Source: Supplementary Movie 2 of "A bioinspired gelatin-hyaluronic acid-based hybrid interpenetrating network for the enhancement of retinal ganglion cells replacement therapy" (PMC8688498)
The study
The authors make injectable hydrogels from gelatin-hydroxyphenyl propionic acid (Gtn-HPA) and hyaluronic acid-tyramine (HA-Tyr), crosslinked by horseradish peroxidase (HRP) and hydrogen peroxide, and test them as carriers for human retinal ganglion cells injected into the rat eye.

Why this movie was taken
It belongs to the passive microrheology test of the materials. No cells are filmed. PLGA microbeads (nominally 10-20 µm) were mixed into the polymer, HRP and H2O2 were added, and 200 µl was quickly pipetted onto a microscope slide and filmed for about 4 min (tracking is also described as 6 min). Bead centres were tracked to calculate mean square displacement. Three formulations were used: Gtn-HPA, IPN75 (75% Gtn-HPA, 25% HA-Tyr) and IPN50 (50% each). By listing order this is probably IPN75, but the caption does not say. Single light-microscopy panel; the red discs on five beads are not explained, and probably mark tracked beads. Scale bar 50 µm; no printed clock, frame interval not stated.

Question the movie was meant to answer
How do the microbeads move over time after the crosslinking reagents are added?

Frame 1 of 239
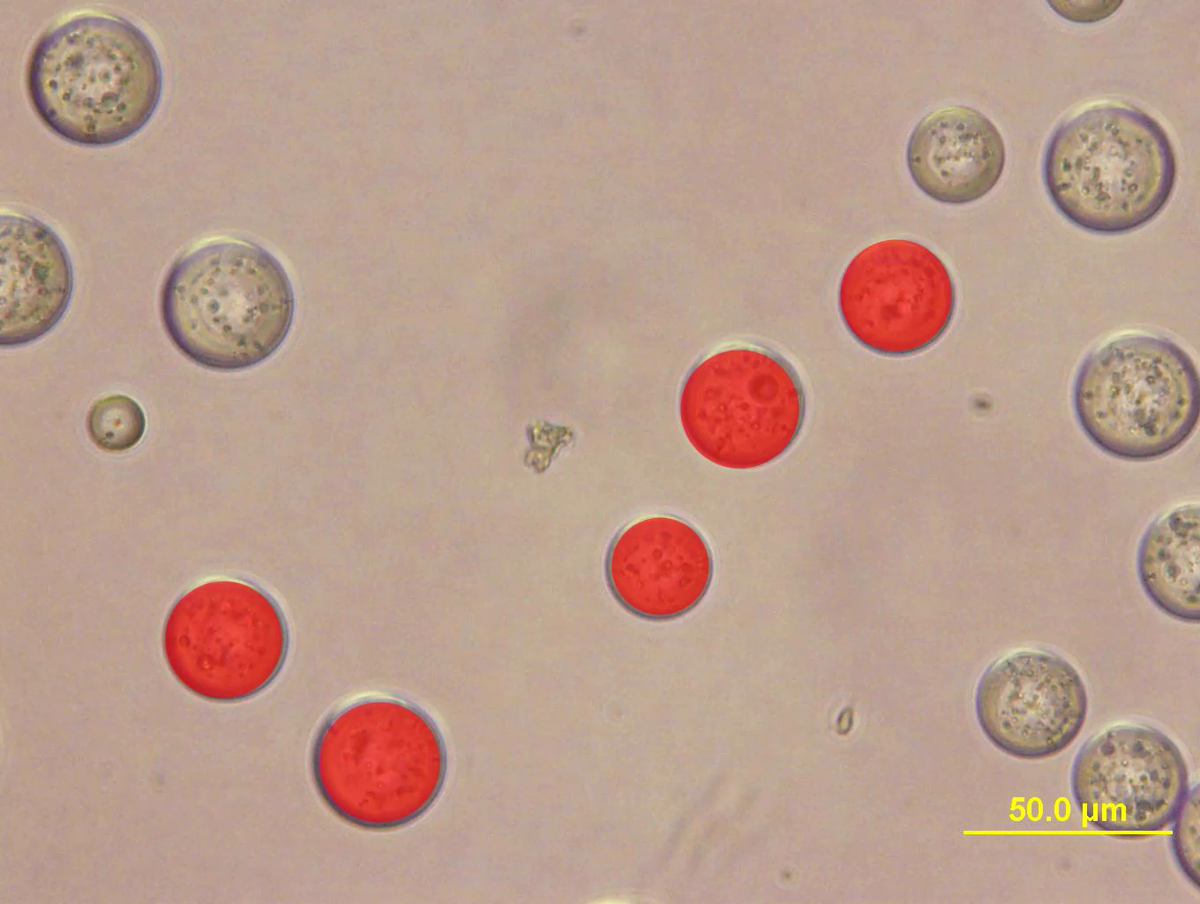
The material here is a polymer solution being turned into a gel, with inert PLGA beads reporting on it from within. Gelatin carries hydroxyphenyl groups and, if this is an IPN blend, hyaluronic acid carries tyramine. HRP uses H2O2 to oxidise these phenols to radicals, which couple into covalent bridges between chains. As bridges accumulate, a connected network should span the liquid, changing it from one that flows to one that holds shape. That transition matters for an injected cell carrier, which must pass through a needle and then keep retinal ganglion cells in place.

The beads test it passively: they move freely while the surroundings are fluid and are held once the network bears load. Here they are dispersed and mostly separate, including the five marked ones, so individual paths can be followed. Most measure about 25-32 µm against the scale bar, larger than the nominal size. Beads this big diffuse only a few micrometres in four minutes even in water, so longer, shared displacements would indicate flow left from pipetting or drift rather than Brownian motion.

The chemistry has presumably begun, since reagents were added before filming, but the clear matrix does not reveal its crosslinking. A single frame cannot distinguish liquid from gel; only subsequent bead motion can.

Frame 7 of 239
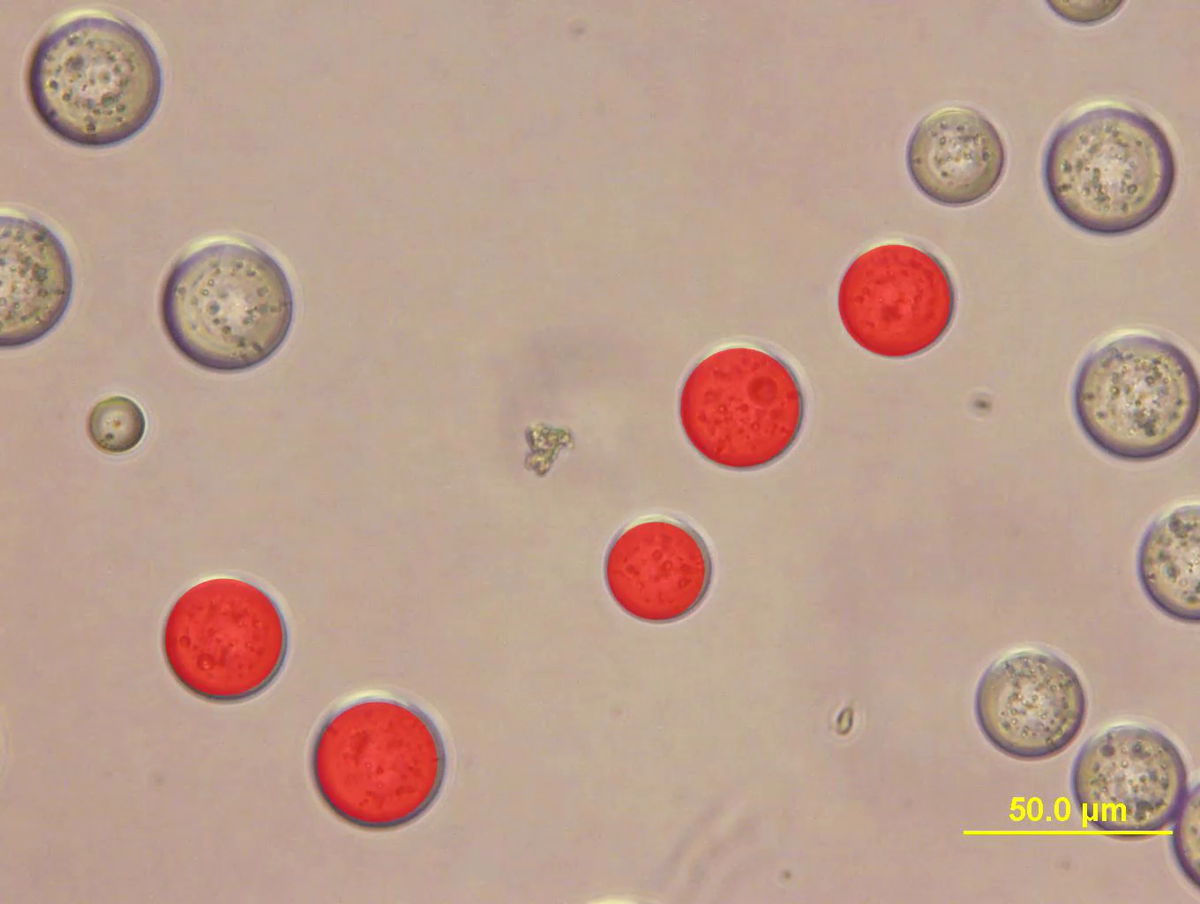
The polymer is still flowing above the glass, while the beads in focus only creep. A faint out-of-focus shadow beside the small clump travels about 13 µm over these six frames, roughly 2 µm per second if the 239 frames span about 4 min. The beads follow the same general direction far more slowly: most shift by 0.3-0.7 µm, the central upper marked bead by up to about 1 µm. Two tiny particles, one elongated and one dot-like, hardly move and are probably fixed to the slide, so stage drift does not explain the shared creep. Fluid that is slowest beside glass and faster above it would give this pattern.

A 30 µm bead would diffuse only about half a micrometre in 6 s even in water, so Brownian motion would be hard to see here whether the surroundings were liquid or gel. HRP is probably joining phenols, but flow this fast means no rigid network yet spans the drop, unless the shadow rides on its surface. The overlaid discs wander slightly against the bead rims, so the smallest steps of marked beads partly reflect marker placement.

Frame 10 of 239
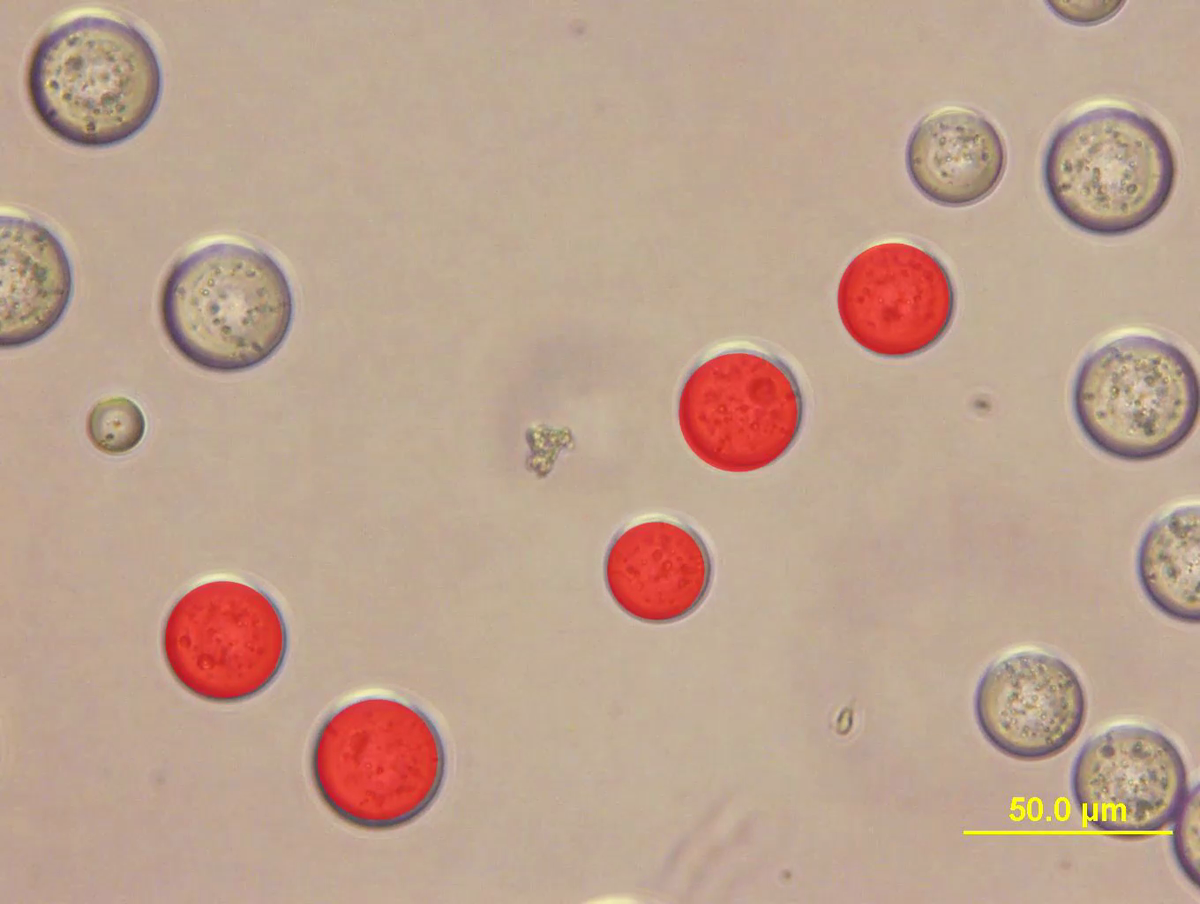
The material holds the beads in focus nearly in place over these three frames, but it still flows at another depth: the out-of-focus shadow beside the clump moves on by about 3 µm, in the same direction as before. Marked and unmarked beads keep their spacing to within about 0.3 µm, and even the smallest bead, which should respond most readily to thermal agitation, has no clear displacement of its own. The pores inside the PLGA beads also keep their orientation, so shear next to the beads is too slow to roll them visibly in this time.

The contrast suggests that the beads sit low in the drop, where liquid drags past slowly, rather than in a set gel. A viscous solution and a young phenol-crosslinked network close to the glass would both look this still over roughly 3 s, assuming the sequence spans 4 min. HRP-driven coupling probably continues unseen. The apparent step of the central upper marked bead is mostly its overlay slipping relative to the rim, so it should not count as bead motion.

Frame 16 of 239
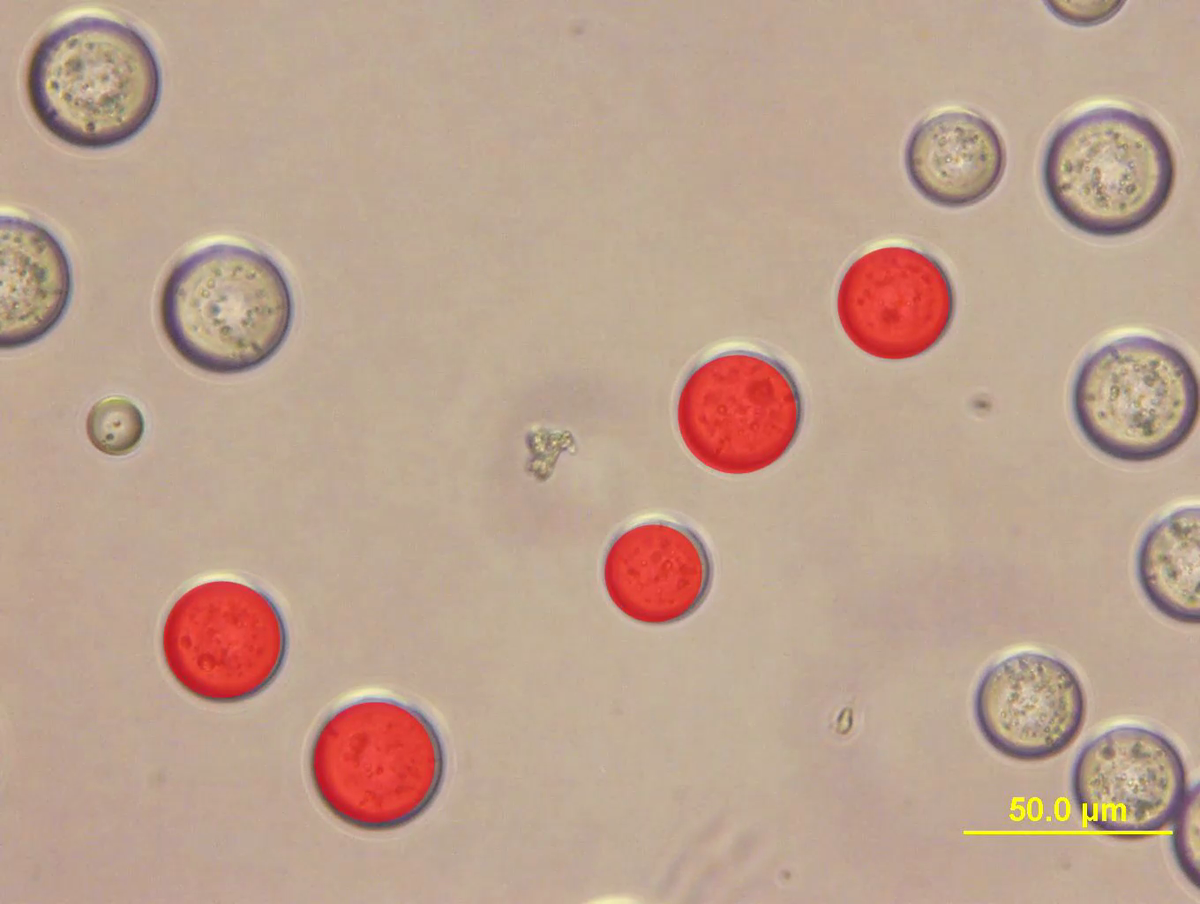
The drop is still being sheared, with no sign of a change from liquid to gel. The out-of-focus shadow slides about 10 µm further and now lies around the clump, while most beads in focus shift by about half a micrometre or less, the clump by about 0.6 µm, mostly in the same direction. The elongated particle and a dot-like speck, probably stuck to the slide, stay put, so this is movement of material over the glass rather than of the stage. The beads move more than ten times more slowly than the shadow, as expected for objects low in a layer that flows faster above.

The smallest bead, about 14 µm across, moves with its neighbours and shows no clear lag. Its internal pores look slightly different, which could mean a small turn in a moving liquid, but the bead rims also change their look at this time, so an optical change is as likely. HRP-driven crosslinking is probably advancing, but these frames do not show it restraining the beads.

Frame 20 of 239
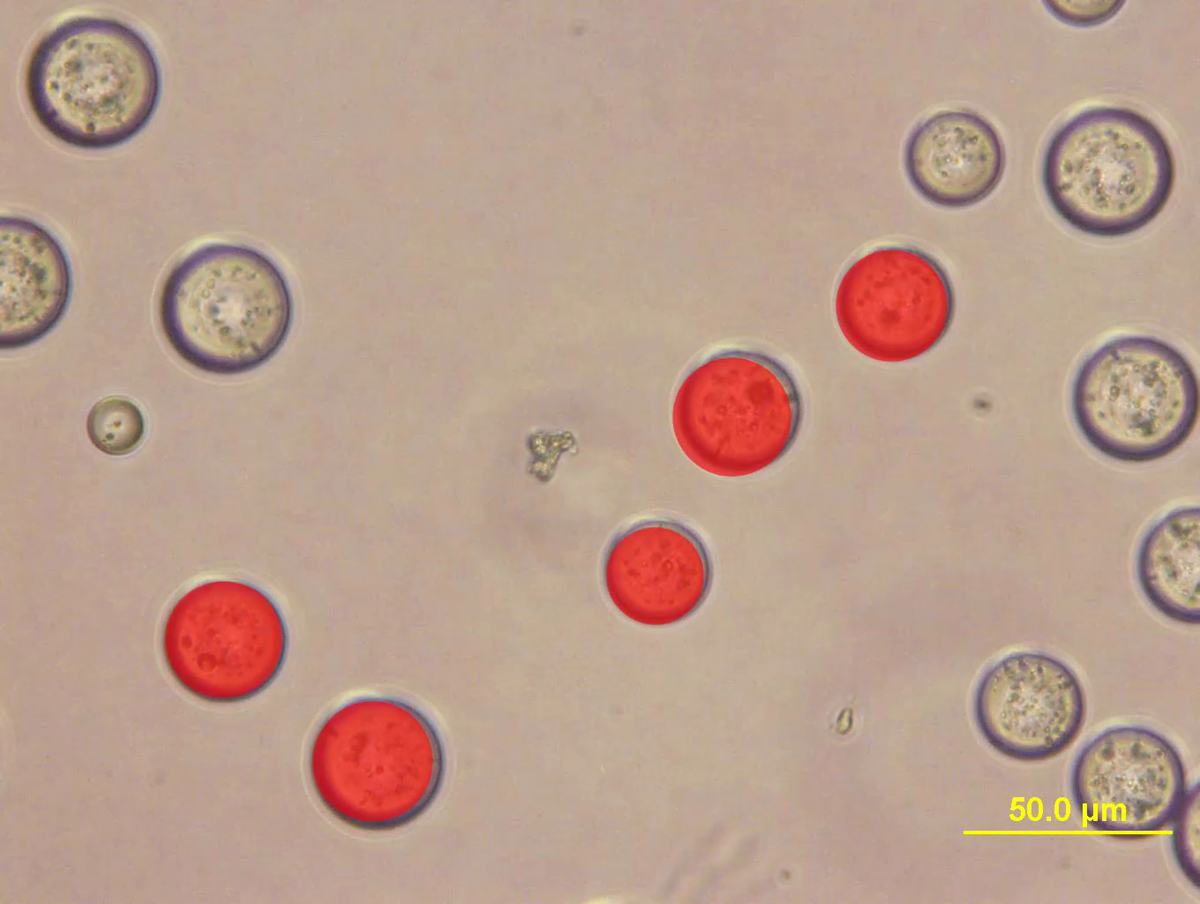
The material near the focal plane creeps on slowly while the flow above it continues, with no identifiable moment of setting. The out-of-focus shadow moves another 4-8 µm past the clump. The central upper marked bead and its outer marked neighbour shift by about 0.35 µm, the clump by about 0.4 µm, and most unmarked beads by 0.3 µm or less. If this interval lasts about 4 s, even the 14 µm bead would wander only about half a micrometre along each axis in water, so such small steps still fit either a viscous polymer solution or a young network near the glass. HRP is probably still adding phenol bridges between chains, but bead motion does not yet reveal their effect.

Rims darken and the bright caps fade on many beads together, while the tiny particles on the slide stay equally sharp. This points to a change in lighting or in optics above the slide rather than in the polymer, and it weakens the hint that the smallest bead had turned. The central upper marked bead's overlay slides by roughly a micrometre more than its rim, so most of that apparent step says nothing about the matrix.

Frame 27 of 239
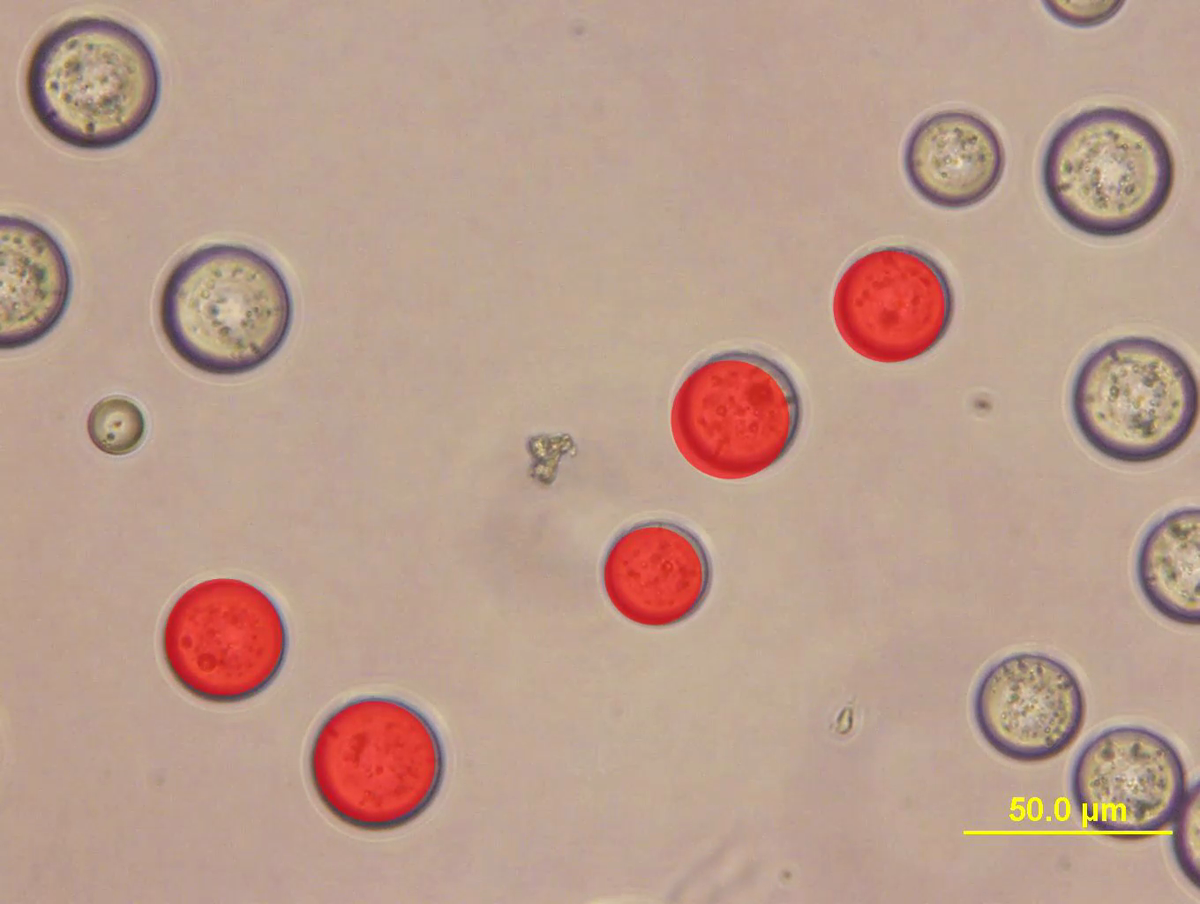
The drop is not locked: the clump and the upper marked beads creep on beneath a faster flow. The out-of-focus shadow has moved about 9 µm further and now lies between the clump and the smaller central marked bead. The clump shifts by about 0.7 µm, the central upper marked bead by about 0.4 µm, and the unmarked beads by 0.2 µm or less, all much less than the shadow. The difference between neighbours suggests that some objects are held more firmly or sit closer to the glass than others.

Another reason for the slow motion should be considered. PLGA is denser than water, and beads this large sink quickly in thin liquids. Because beads of different sizes share nearly one focal plane, many may already rest on the slide, where contact would hold them whatever the gel's state. In a companion movie of the same test, blurred beads come into this plane and then stay there. HRP is probably still coupling phenols, but near-stillness at the glass does not show a network bearing load. The marked discs again slide against steadier rims.

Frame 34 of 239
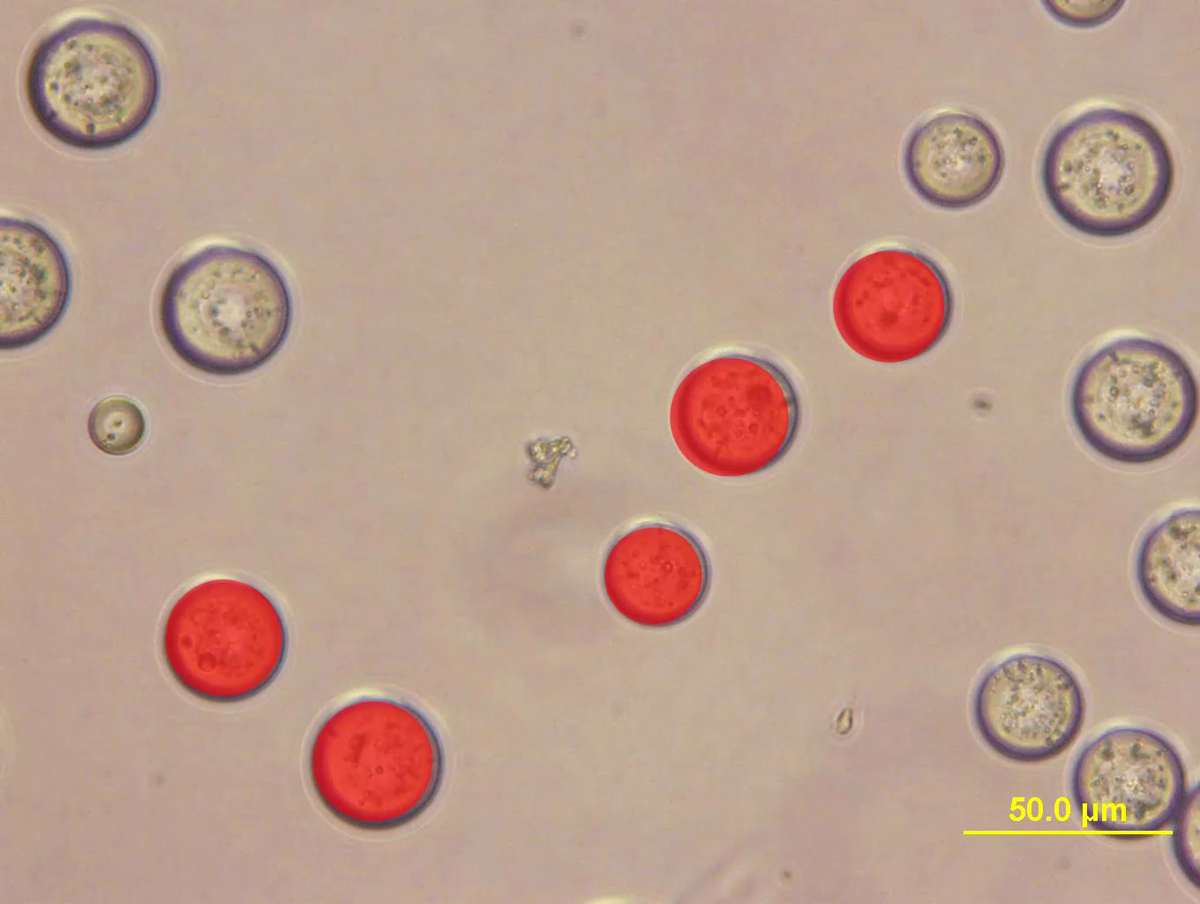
The drop keeps flowing over a nearly still layer of beads. The out-of-focus shadow moves another 9-10 µm, now beside the smaller central marked bead, and spreads into a broader, more rounded patch. At about 1.3 µm per second, if one frame is about 1 s, it is a little slower than in the first frames, when it covered about 1.8. It may be an out-of-focus bead, a bubble or a feature of the drop surface, carried by material that has not set.

The clump creeps about 0.6-0.8 µm the same way, more than its neighbours, so its independent motion is growing. The central upper marked bead shifts about 0.3 µm, and the unmarked bead rims hold within about 0.2 µm. The stillness in focus may therefore owe more to contact with the slide, or to liquid slowing near glass, than to a finished network.

Bright caps return on the same side of many beads in the last two frames, a shared optical change rather than a sign of gelation. HRP coupling probably continues, without a visible setting point.

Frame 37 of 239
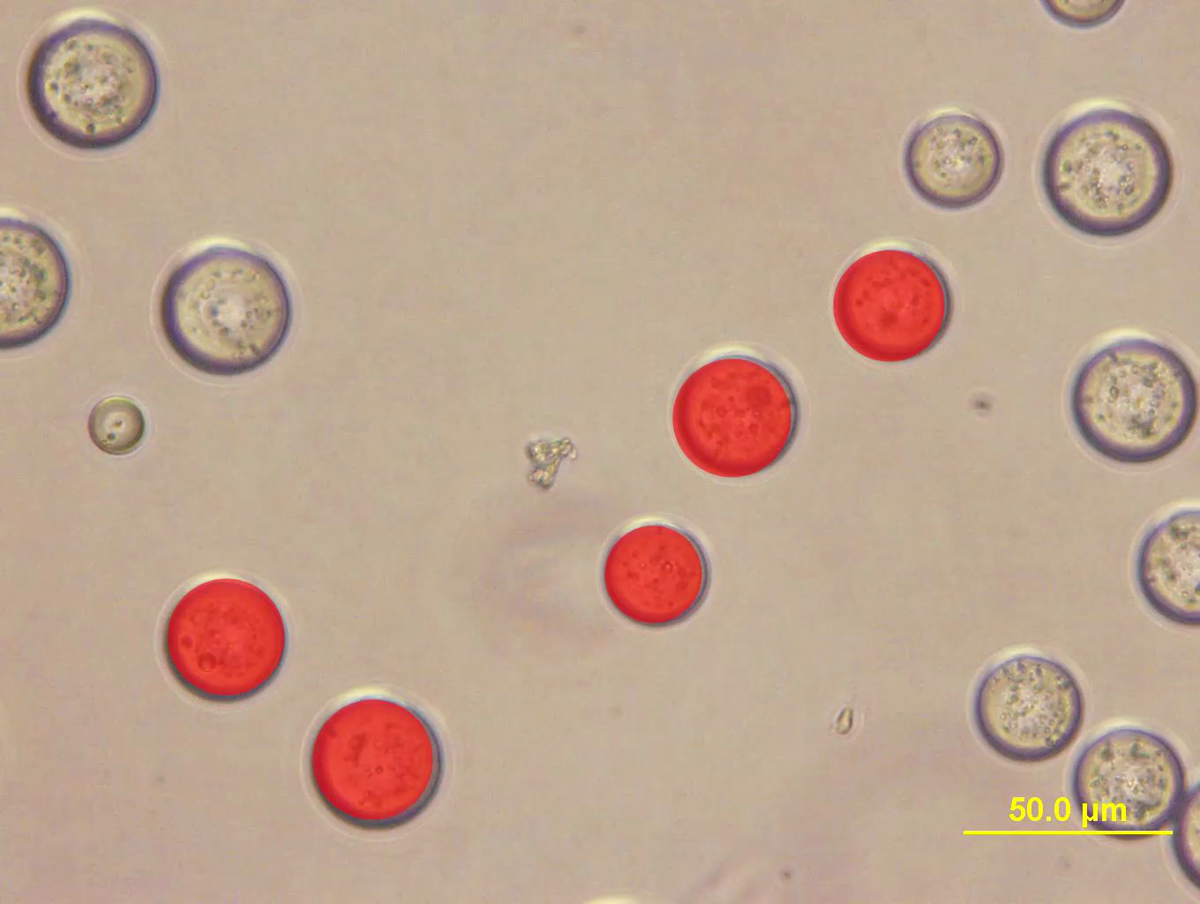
The layer in focus hardly moves over these three frames, while the flow at another depth goes on. The out-of-focus shadow advances by about 4-5 µm beside the smaller central marked bead, and the clump creeps up to about half a micrometre in the same direction. The large beads hold their positions to within about 0.3 µm.

The elongated particle between the marked beads and the lower cluster, only about 4 by 7 µm, stays within about 0.1 µm. If the frames span about 3 s, a particle that size would typically wander 0.6-0.8 µm along each axis in water. Its stillness could mean thick polymer, but it has not joined the creep that carried the beads in earlier frames, so it is probably stuck to the slide and serves better as a fixed reference than as a probe of the gel. HRP coupling probably continues, with no visible setting point.

